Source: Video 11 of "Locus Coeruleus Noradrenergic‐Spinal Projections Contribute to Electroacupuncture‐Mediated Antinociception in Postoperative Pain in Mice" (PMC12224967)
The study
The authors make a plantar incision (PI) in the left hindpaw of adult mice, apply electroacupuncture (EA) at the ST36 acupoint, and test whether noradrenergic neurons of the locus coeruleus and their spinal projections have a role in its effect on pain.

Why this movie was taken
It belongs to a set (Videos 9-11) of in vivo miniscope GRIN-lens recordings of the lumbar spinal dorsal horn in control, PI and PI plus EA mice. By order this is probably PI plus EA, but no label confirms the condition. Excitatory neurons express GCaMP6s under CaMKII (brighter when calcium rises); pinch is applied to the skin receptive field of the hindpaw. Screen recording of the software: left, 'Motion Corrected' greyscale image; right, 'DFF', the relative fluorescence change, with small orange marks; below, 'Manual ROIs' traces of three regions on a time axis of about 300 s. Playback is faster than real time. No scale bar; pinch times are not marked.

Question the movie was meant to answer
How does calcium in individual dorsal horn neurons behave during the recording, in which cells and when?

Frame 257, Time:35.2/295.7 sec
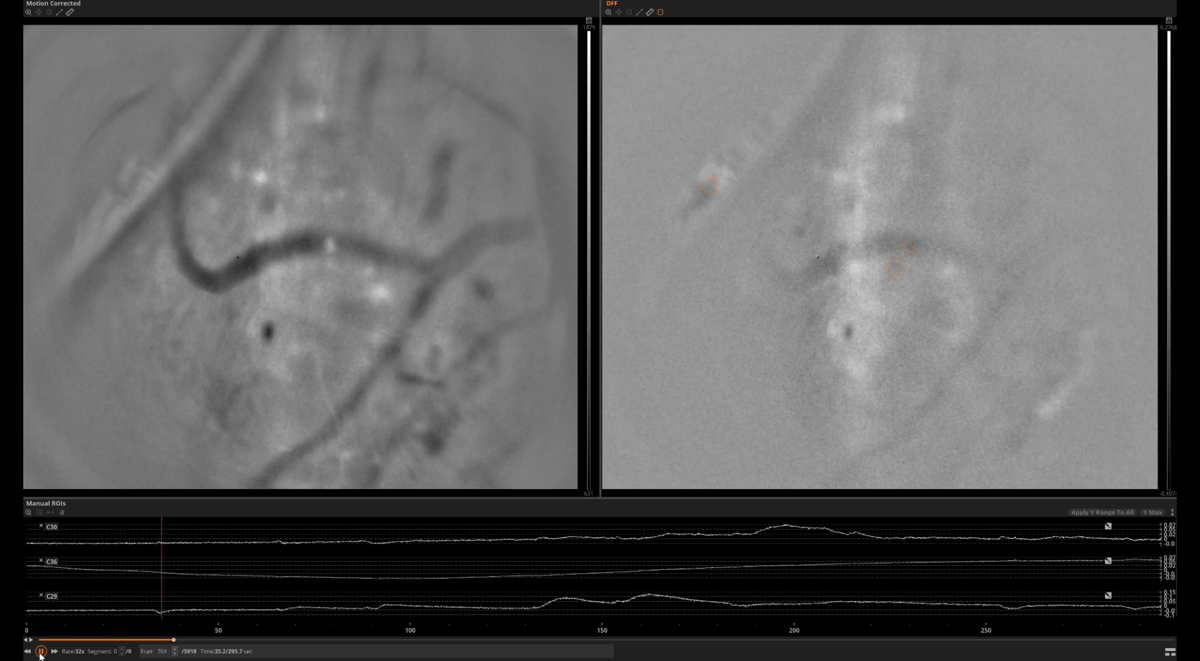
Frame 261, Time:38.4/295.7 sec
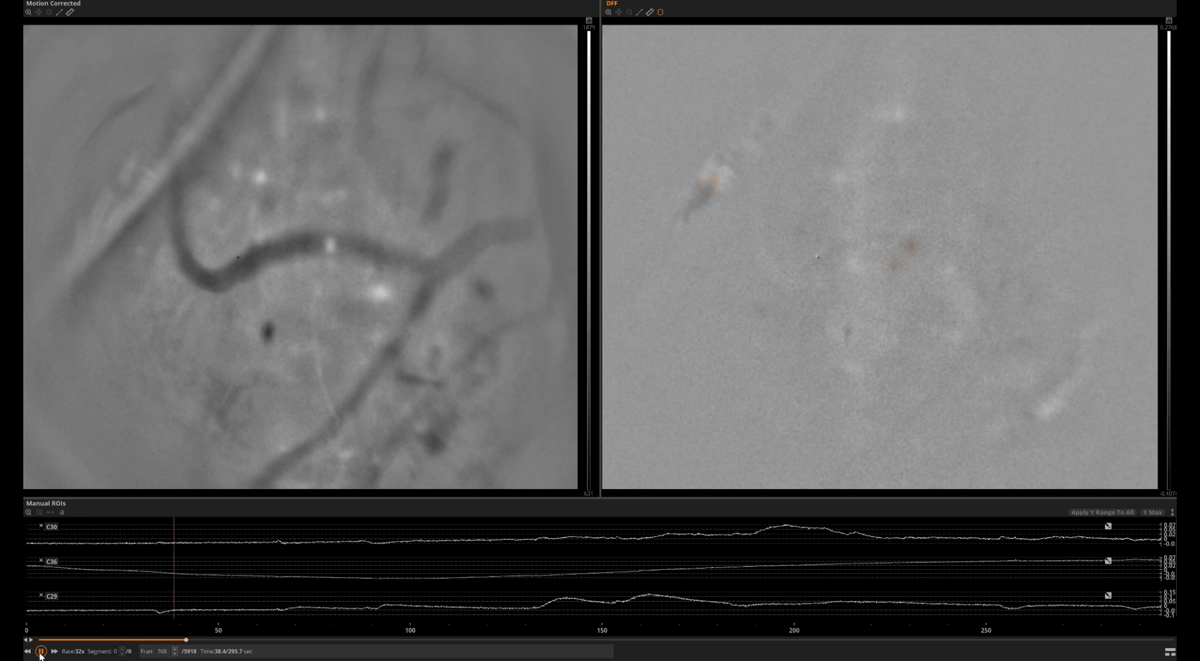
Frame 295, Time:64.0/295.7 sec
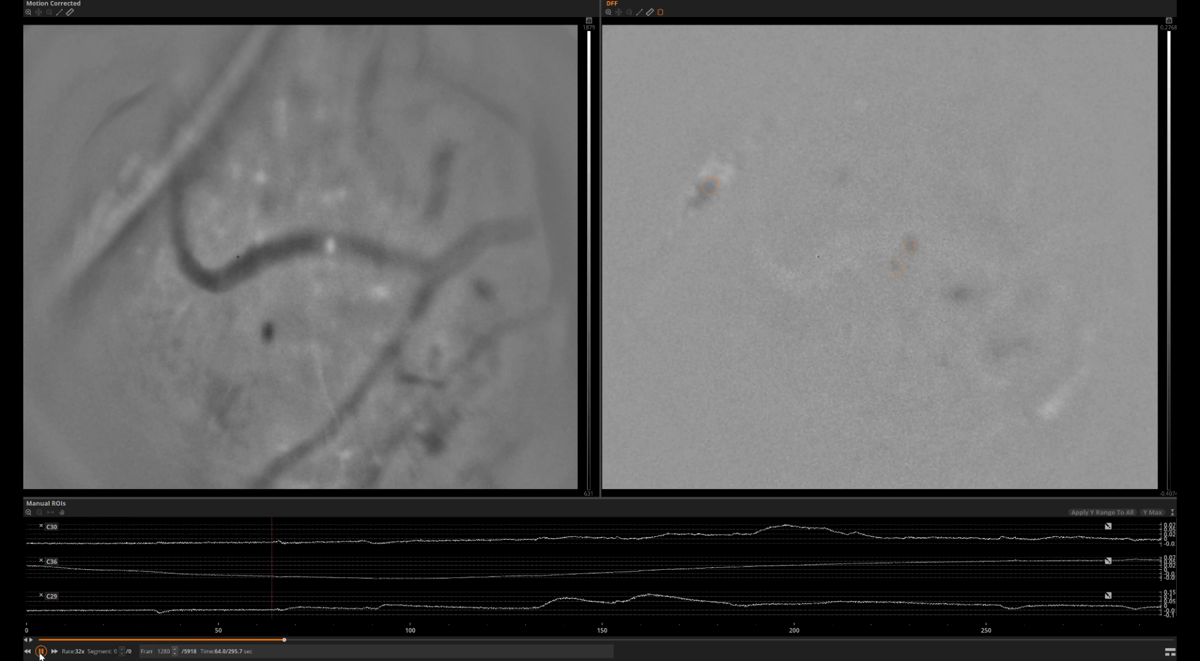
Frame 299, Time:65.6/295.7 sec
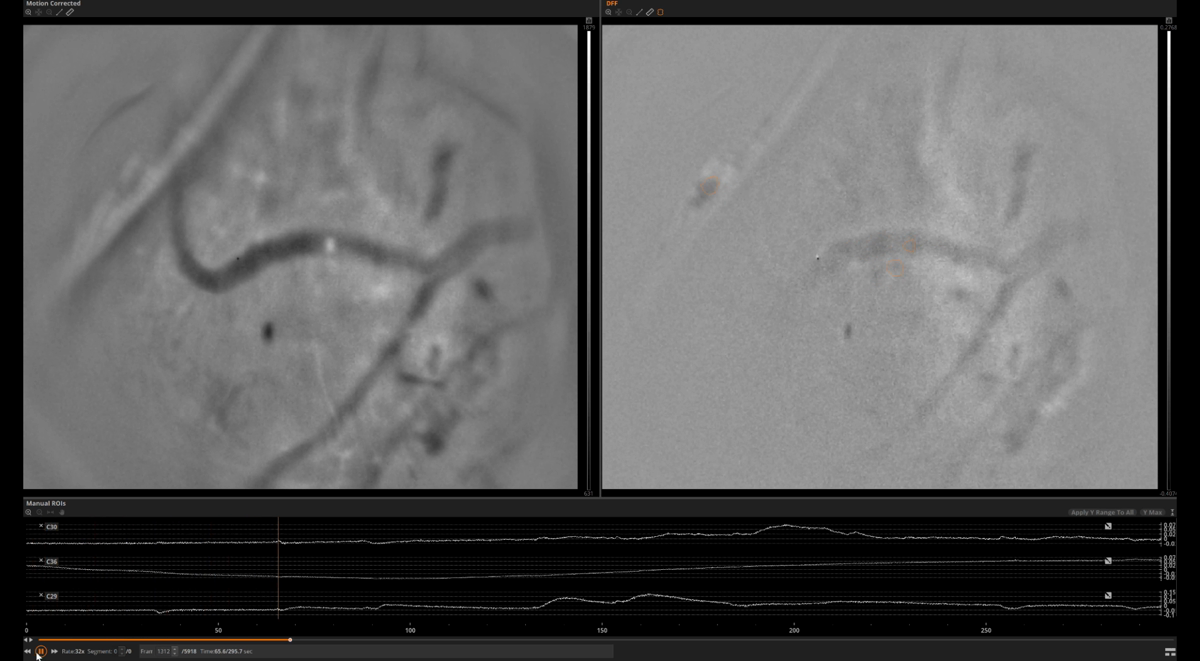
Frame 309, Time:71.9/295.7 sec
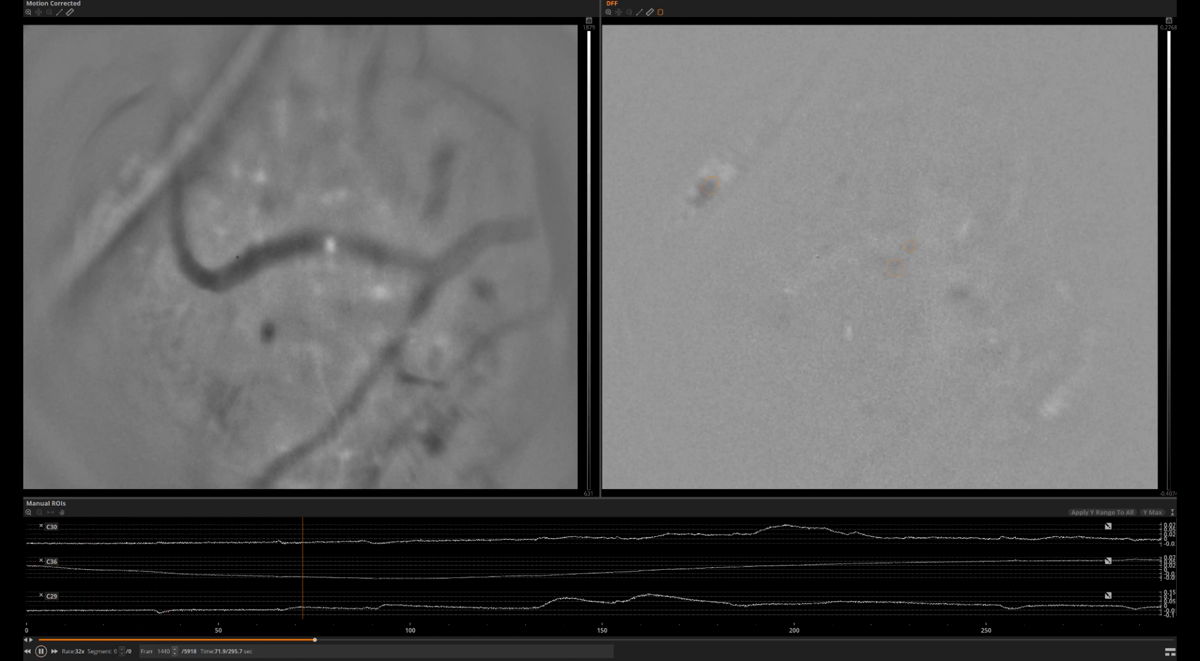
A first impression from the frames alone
Burst composition shifts from a neuropil-dominated strip to scattered discrete cell bodies. Seen: the first and third bursts are strong continuous strips with diffuse glow. The seventh condenses from weak diffuse signal into spots, and the eighth consists mostly of sharp, separate cell bodies with little strip. At least one bright cell well above the vessel stands out only in the eighth burst. Inference: afferent or dendritic drive may fall while excitability of selected cells rises, or the recruited ensemble may reorganise with repeated noxious input. Noradrenergic presynaptic inhibition of afferents is known and could reduce neuropil signal while leaving some cells driven, but this movie does not test it. A slow focus change toward cell bodies is a serious alternative.

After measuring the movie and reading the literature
Pinch response pattern varies, without a steady shift
In this mouse spinal cord recording the early pinches light up broad glowing strips and the last one mostly separate cells, but there is no steady change, 13 of the 14 spots seen last had already responded to an earlier pinch, and recordings without acupuncture vary in a similar way, so differences between the pinches are the more likely cause, although where and how hard the paw was pinched was not recorded.

Pinch site and force were not recorded, so the decisive test cannot be run, and the cause given below is inferred.

The film shows pinch responses in the dorsal horn of a mouse after EA (title card). The first reader saw glowing strips early and separate cell bodies late, and suggested falling afferent drive or a reorganised ensemble.

The end points are real: the first 3 of 8 bursts are strips, and the last is mostly spots. Diffuse signal tends to fall with order (rho -0.69, p 0.058). A steady shift is not established. The share of cell signal above its surround gives no significant trend in any of 12 settings, although the sign is always positive. In the same cells, comparing an early with a late burst in a similar position, the share rose in 3 of 13 (335 to 559) and 11 of 14 (301 to 559); but burst 301 differs as strongly from the very next burst (11 of 12). Three comparisons with the last burst are flat. Nor are new cells recruited in number: 13 of 14 spots in the last burst had responded before. The exception is the cell the reader noticed.

What changes more clearly is position. The strip centroid moves from x 258 to about 350 and then 390, and the share follows position (rho 0.74, p 0.037) better than order (rho 0.48, p 0.23). Position and order are, however, correlated (rho 0.83), and the single late burst nearer the early strip is only a partial return. Strip-like somatotopy is known from PMC9440908, and recruitment by harder pinches from PMC4853475. Variation in pinch site or strength is thus my best explanation, at about 60%.

In the control and PI films the share also rises with order, without EA. They share one field (r 0.74), so count as one replicate. An order effect remains possible at about 17%, but would not be specific to EA.

Focus was the reader's main alternative. Resting sharpness rises 13%, but vessel edges do not narrow consistently, and blur strong enough to mimic a strip would have shown at the loop. Smaller drift, or drift at cell depth, is not excluded.

The source paper reports averages of selected cells (Figures 5 and 7) and, in what I read, no pinch-by-pinch pattern. The remaining value is a caution: glow that differs between pinches may leak into one-photon cell traces.

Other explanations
1. True order effect (habituation, lower afferent or dendritic drive, or sustained excitability of selected cells), about 17%. For: annulus falls with order (rho -0.69, p 0.058); fraction rises with order in Videos 9 and 10; sign positive in 12 of 12 settings here; a few cells rise tonically at rest (y261 x348 about -30 to +20 levels). Against: 3 of 13 shared cells rise from 335 to 559; 0 of 3 comparisons within the second group is significant; 13 of 14 last-burst spots are not new. If real, not EA-specific, as it appears without EA. Noradrenergic cause untested.
2. Slow focus change, about 8%. For: resting gradient up 13%; main vessel narrower on one side (8.0 to 7.5 px). Against: other edges unchanged or wider; the blur needed to mimic a strip would show at the loop. Small drift, or drift only at cell depth, not excluded.
3. Isoflurane depth, about 8%. For: mice under isoflurane (Figure 5K); anaesthesia suppresses such responses (PMC4853475). Against: burst size does not change smoothly. Not testable here.
4. Sampling phase and indicator kinetics as sole cause, about 5%. For: fraction rises in decay. Against: last burst already spotty on its rise.
5. Display scaling, saturation or bleaching, about 2%. DFF median 147-148, flat noise, no saturated pixels in the left panel.

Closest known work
Nearest: PMC9440908 (opened, a check, passages): two-photon imaging of mouse dorsal horn, ex vivo. Same: skin position selects medio-lateral, rostrocaudally elongated bands; brush responses show no significant rundown on repetition. Differs: cell-resolved, ex vivo, no EA, no glow. Left as new: only that one-photon pinch responses in this film differ in glow and cell content between pinches, which is expected.
PMC4853475 (opened, checks, passages): one-photon and two-photon imaging with CaMKII-GCaMP6f; more active neurons with pinch pressure, overlapping ensembles for different stimuli, suppression by anaesthesia. Differs: tail pinch; hindpaw pinch gave little or no signal; no neuropil-to-soma shift in the passages read.
PMC4123881 (opened, checks, passages): in vivo two-photon; pinch at three abdominal points recruits different subsets. Differs: body site and ratiometric sensor.
PMC5823956 (not opened, abstract): out-of-focus neuropil contaminates cell regions.

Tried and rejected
High-pass to low-pass ratio: not monotonic, depends on amplitude, replaced by soma against annulus. First panel crop included borders; redone in a check. Total edge gradient as a focus index: raised by bursts and tonic cell brightening; replaced by vessel edge widths. The round-dark and main2 fits were unstable and unused; the branch edge w1 does not react to test blur. Diffuse amplitude as sole driver: not supported (rho -0.38, p 0.35). My earlier wording that burst 559 simply returns to the early strip was too strong: it lies between the groups. My earlier suggestion that a set of new cells is recruited last was wrong: 1 of 14. Searches on EA or noradrenergic imaging gave no closer match.

